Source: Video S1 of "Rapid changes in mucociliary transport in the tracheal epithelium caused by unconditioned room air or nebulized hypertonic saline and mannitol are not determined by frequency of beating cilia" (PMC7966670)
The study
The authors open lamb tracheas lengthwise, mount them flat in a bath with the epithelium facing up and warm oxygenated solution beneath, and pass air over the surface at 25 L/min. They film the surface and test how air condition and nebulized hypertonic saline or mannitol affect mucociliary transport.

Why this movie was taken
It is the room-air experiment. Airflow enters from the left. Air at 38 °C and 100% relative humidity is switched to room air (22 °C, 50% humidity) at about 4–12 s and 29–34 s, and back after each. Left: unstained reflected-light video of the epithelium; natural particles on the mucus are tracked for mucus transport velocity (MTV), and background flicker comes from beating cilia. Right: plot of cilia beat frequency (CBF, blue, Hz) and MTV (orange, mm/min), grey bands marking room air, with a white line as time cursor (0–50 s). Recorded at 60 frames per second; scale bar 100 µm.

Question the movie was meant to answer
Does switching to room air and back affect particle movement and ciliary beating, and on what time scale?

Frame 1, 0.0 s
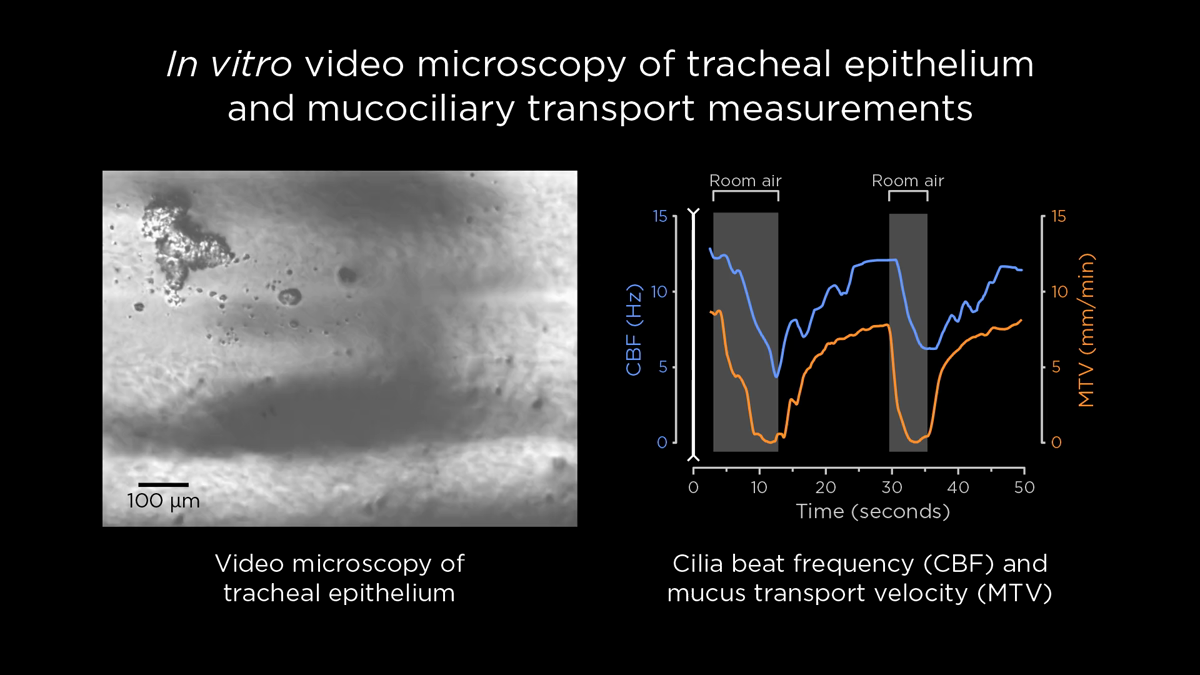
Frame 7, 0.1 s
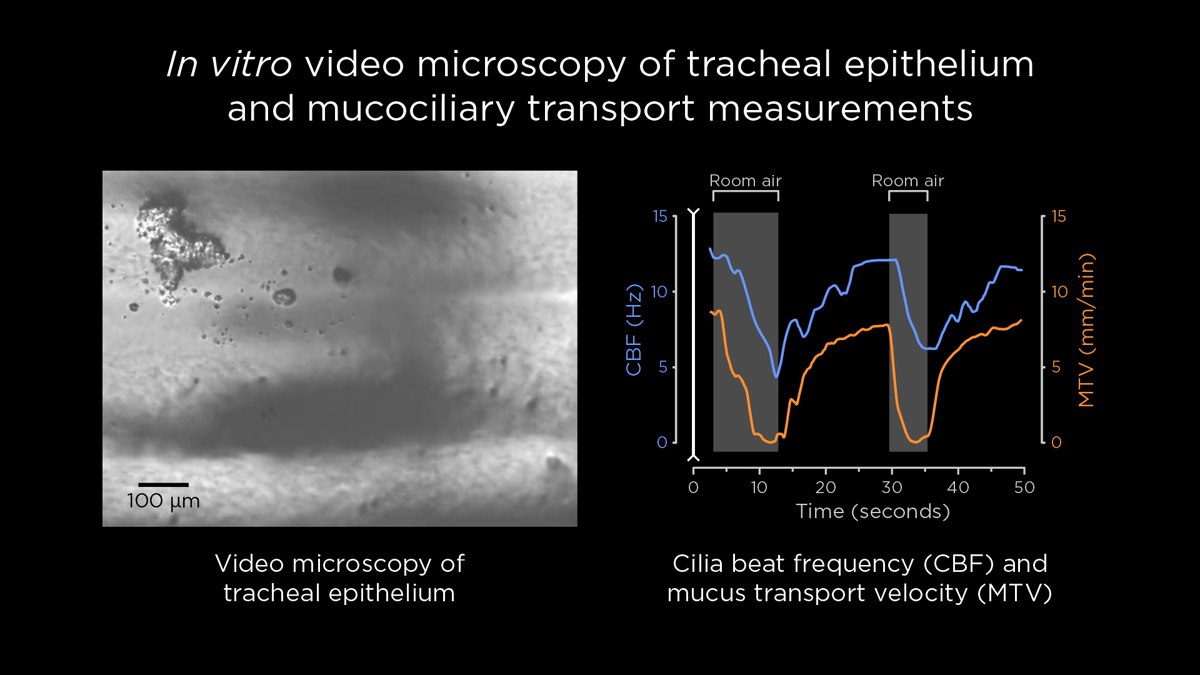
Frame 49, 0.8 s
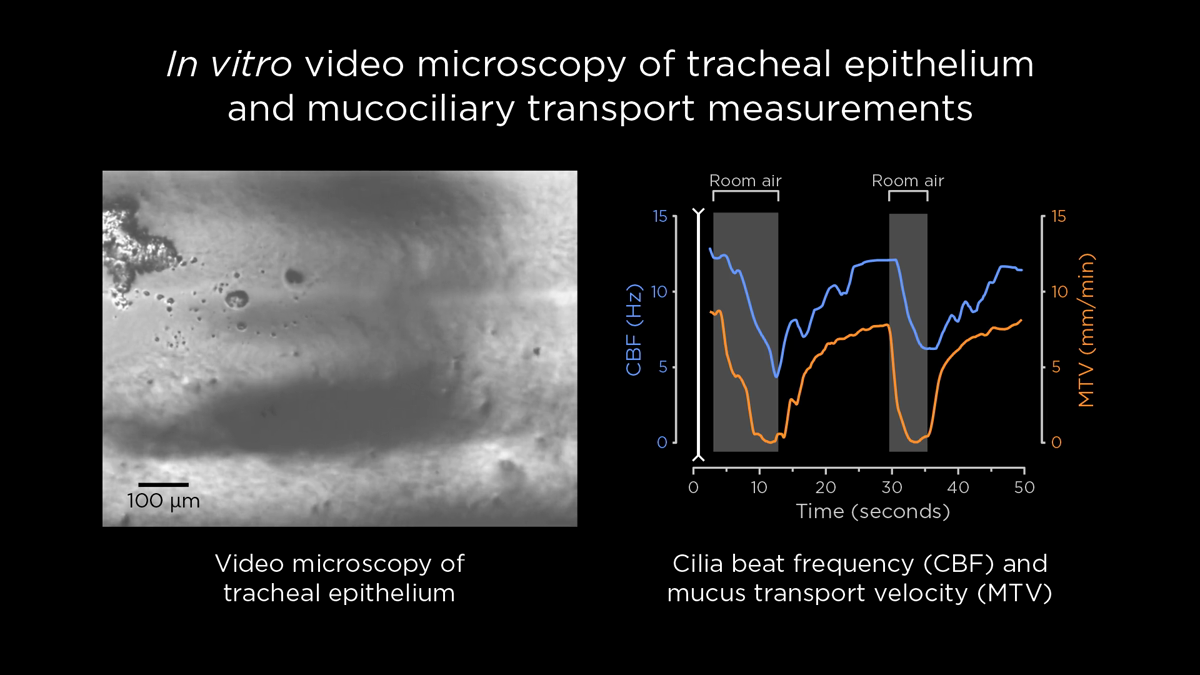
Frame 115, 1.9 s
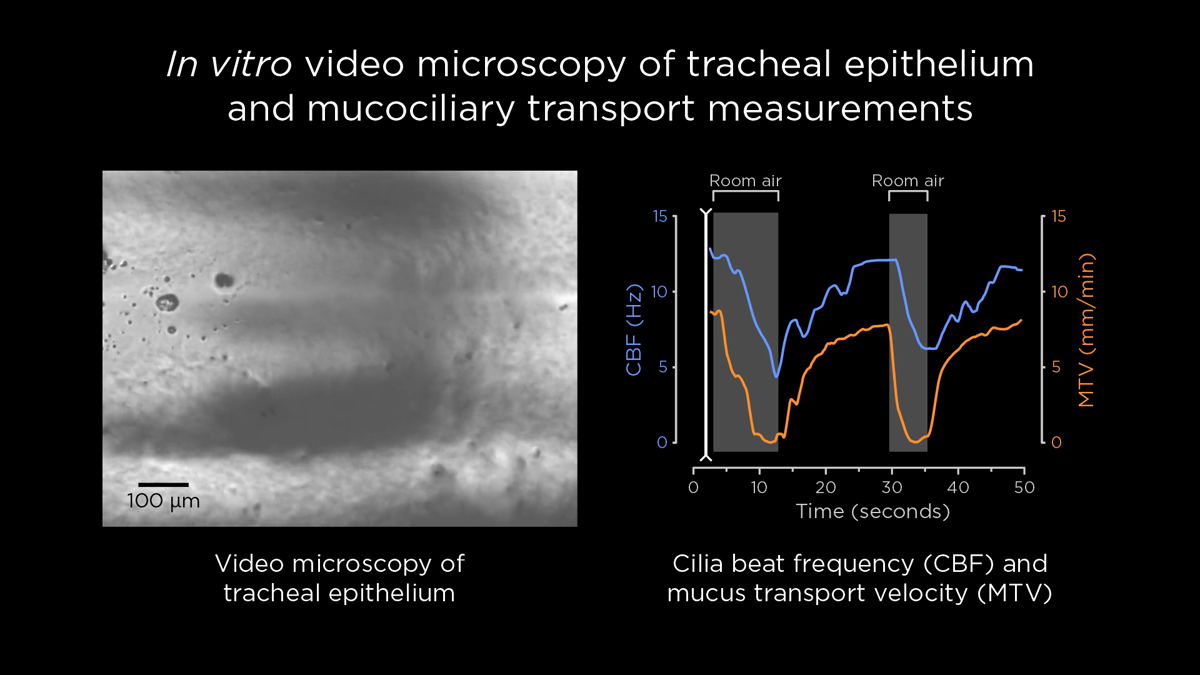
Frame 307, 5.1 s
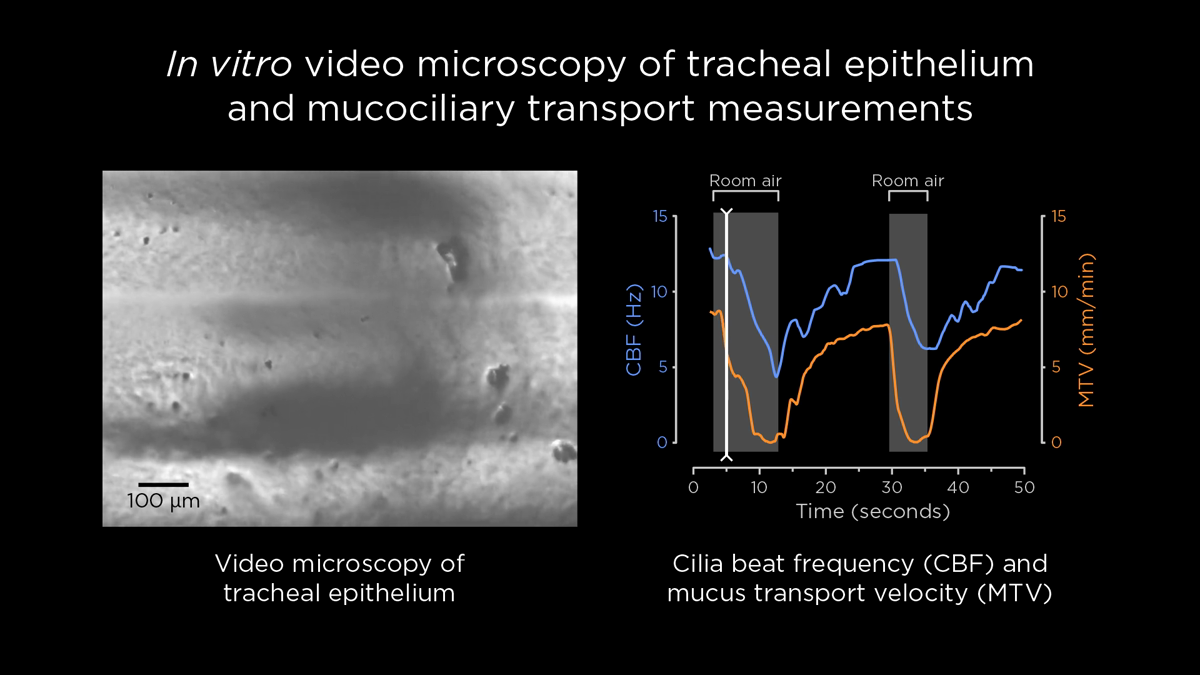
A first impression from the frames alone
The mucus sheet changes heading in steps, with a new direction after each stall. Particles run almost parallel to the airflow axis at baseline (about 2-3°), at about 6-7° after the first stall, and at about 11-14° after the second. Two upper clumps that enter at nearly the same place, one at about 24 s and one at about 41 s, follow clearly different paths (about 6° and 13°), so position alone does not explain the turn. The small upper clump moves at about 5-7° just before the second stall and already at about 11° once it is moving again. The large lower clump also turns, from about 6° to about 11°. Fixed tissue spots stay put. Cilia are not expected to reorient in seconds. Possible causes are a changed balance of pull between ciliary fields linked by the gel, an anchored strand or sticky spot left outside the view by drying, or a changed liquid-depth profile. If stalls reset the direction of clearance, the damage is more than a loss of speed.

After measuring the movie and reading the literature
Mucus veers sideways as dry air slows it
In one film of a lamb windpipe, both times room air slowed the mucus it also swung sideways by several degrees while slowing and later restarted on a more slanted course than at first, but in two films without any stall the mucus also changed course.

Limits first. This is one trachea and two exposures. No unstalled film of the same tissue exists, and both of the paper's other films change heading without a stall. The cause is untested.

What is seen. Mucus runs right to left, against the airflow. With position allowed for, its heading is 3.0° before exposure, 5.4° between exposures and 12.6° after the second. All 6 cells of the field that can be followed across both stalls end higher. Tissue rotation is at most 0.25°. Forward speed recovers nearly fully, while sideways speed rises from 0.42 to about 1.5 mm/min.

The sheet veers while slowing, not only after stalling. I compared each particle with itself, after following tissue movement more finely. In the first exposure 5 of 5 particles turned, and in the second 6 of 6. The same scan in steady flow gives changes of -2.0 to +0.7°, against +3.3 to +12.3° during slowing. The tissue also slides in the same direction, by up to 6 px; correcting for it removes 0.9–1.7° of the slow-phase heading, not the turn. A sharp peak at 30.25 s coincides with a tissue jolt and is withdrawn.

What goes against a 'reset'. On restart after the first stall, 2 of 2 particles turned back. After the second, 6 of 6 stayed above their earlier heading, but 3 of 6 had begun to turn back. The lasting rise after the first stall is 2.4°, smaller than the 5° that the saline film moved in 20 s of humid air before any saline. So the rapid turn tracks slowing; the lasting offsets may be ordinary wandering.

I favour a coherent gel sheet, larger than the field, whose heading reflects uneven drive and drag. Velocity is nearly uniform, and the paper shows that room air acts unevenly, with beating lost most near the inlet and kept in lengthwise bands. A strand anchored outside the field, or airflow effects on switching, are not excluded. Reorienting cilia is unlikely, since published reorientation takes about a day; my own test of it failed.

All eight figures were opened; each treats transport as a speed only. The nearest known result is a shift in average heading after hypertonic aerosol on excised pig trachea (PMC5434541). What is left as new is a seconds-scale turn with slowing under room air, in the same particles, in this one film. Damage is not supported.

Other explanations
1. Ordinary wandering of the sheet (new plaque, uneven secretion): about 10% for the turn during slowing, about 45% for the lasting offsets. For: S2 moves about 5° in 20 s of humid air. Against, for the rapid turn only: 2 of 2 exposures, 5/5 and 6/6 particles, and steady-flow windows give -2.0 to +0.7°.

2. Anchored strand or sticky patch outside the field: about 15%. For: would deflect a coherent sheet. Against: none seen, no recoil. Not excluded.

3. Tissue movement or focus: about 7% for the rapid turn, about 1% for the lasting change. For: tissue shifts the same way as the turn, up to 6 px, and the authors report debris going out of focus during slowing. Against: finer correction removes only 0.9–1.7°; rotation at most 0.25°.

4. Airflow shear or surface-tension gradient on switching: about 8%, untested. Fits the fast onset; does not predict a sideways direction.

5. Cilia reorient: about 3%. Published reorientation takes about 24 h (PMC7242329). My flicker-orientation test failed and says nothing either way.

6. Position only: about 1%. Against: matched cells and same particles.

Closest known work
Nearest: PMC5434541 (opened). Beads on excised trachea rarely move straight along the axis; in pig the average direction is -14.3° at baseline and +28.3° after hypertonic aerosol. Same: heading depends on surface treatment. Differs: pooled over minutes, no room air, no slowing. Left as new: the onset within about a second or two of slowing under room air, followed in the same particles, in one trachea.

PMC8827335 (opened): oblique transport in mammals (sheep median 14°), aligned with metachronal waves. Static.

PMC7242329 (opened): beat directions realign with mucus flow over 24 h. Too slow.

PMC13672628 (passages): mucus channels and droplets presumed to change over time in culture.

PMC13345036 (passages): strands capture and carry particles; no heading change on drying.

PMC9060506 (abstract only): elastic recoil of disks in CF pigs.

Seven searches found no seconds-scale turn on drying; closed papers were not covered.

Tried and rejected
Flicker orientation by structure tensor: low coherence, thirds disagreed; not used. Constant sideways drift with reduced forward speed: rejected, as sideways speed rises at similar forward speed. Tissue correction at ±1 s: replaced by ±0.2 s because a brief jolt could mimic onset; the turn survived, the 30.25 s peak is withdrawn. 'The turn comes after each stall': rejected; most starts during slowing, with a smaller +2.8–2.9° at restart. First S2 tracking before 40 s locked on to the drawn blue frame; redone with it masked. One script failed and was rerun. Headings during full stall are noise and ignored.

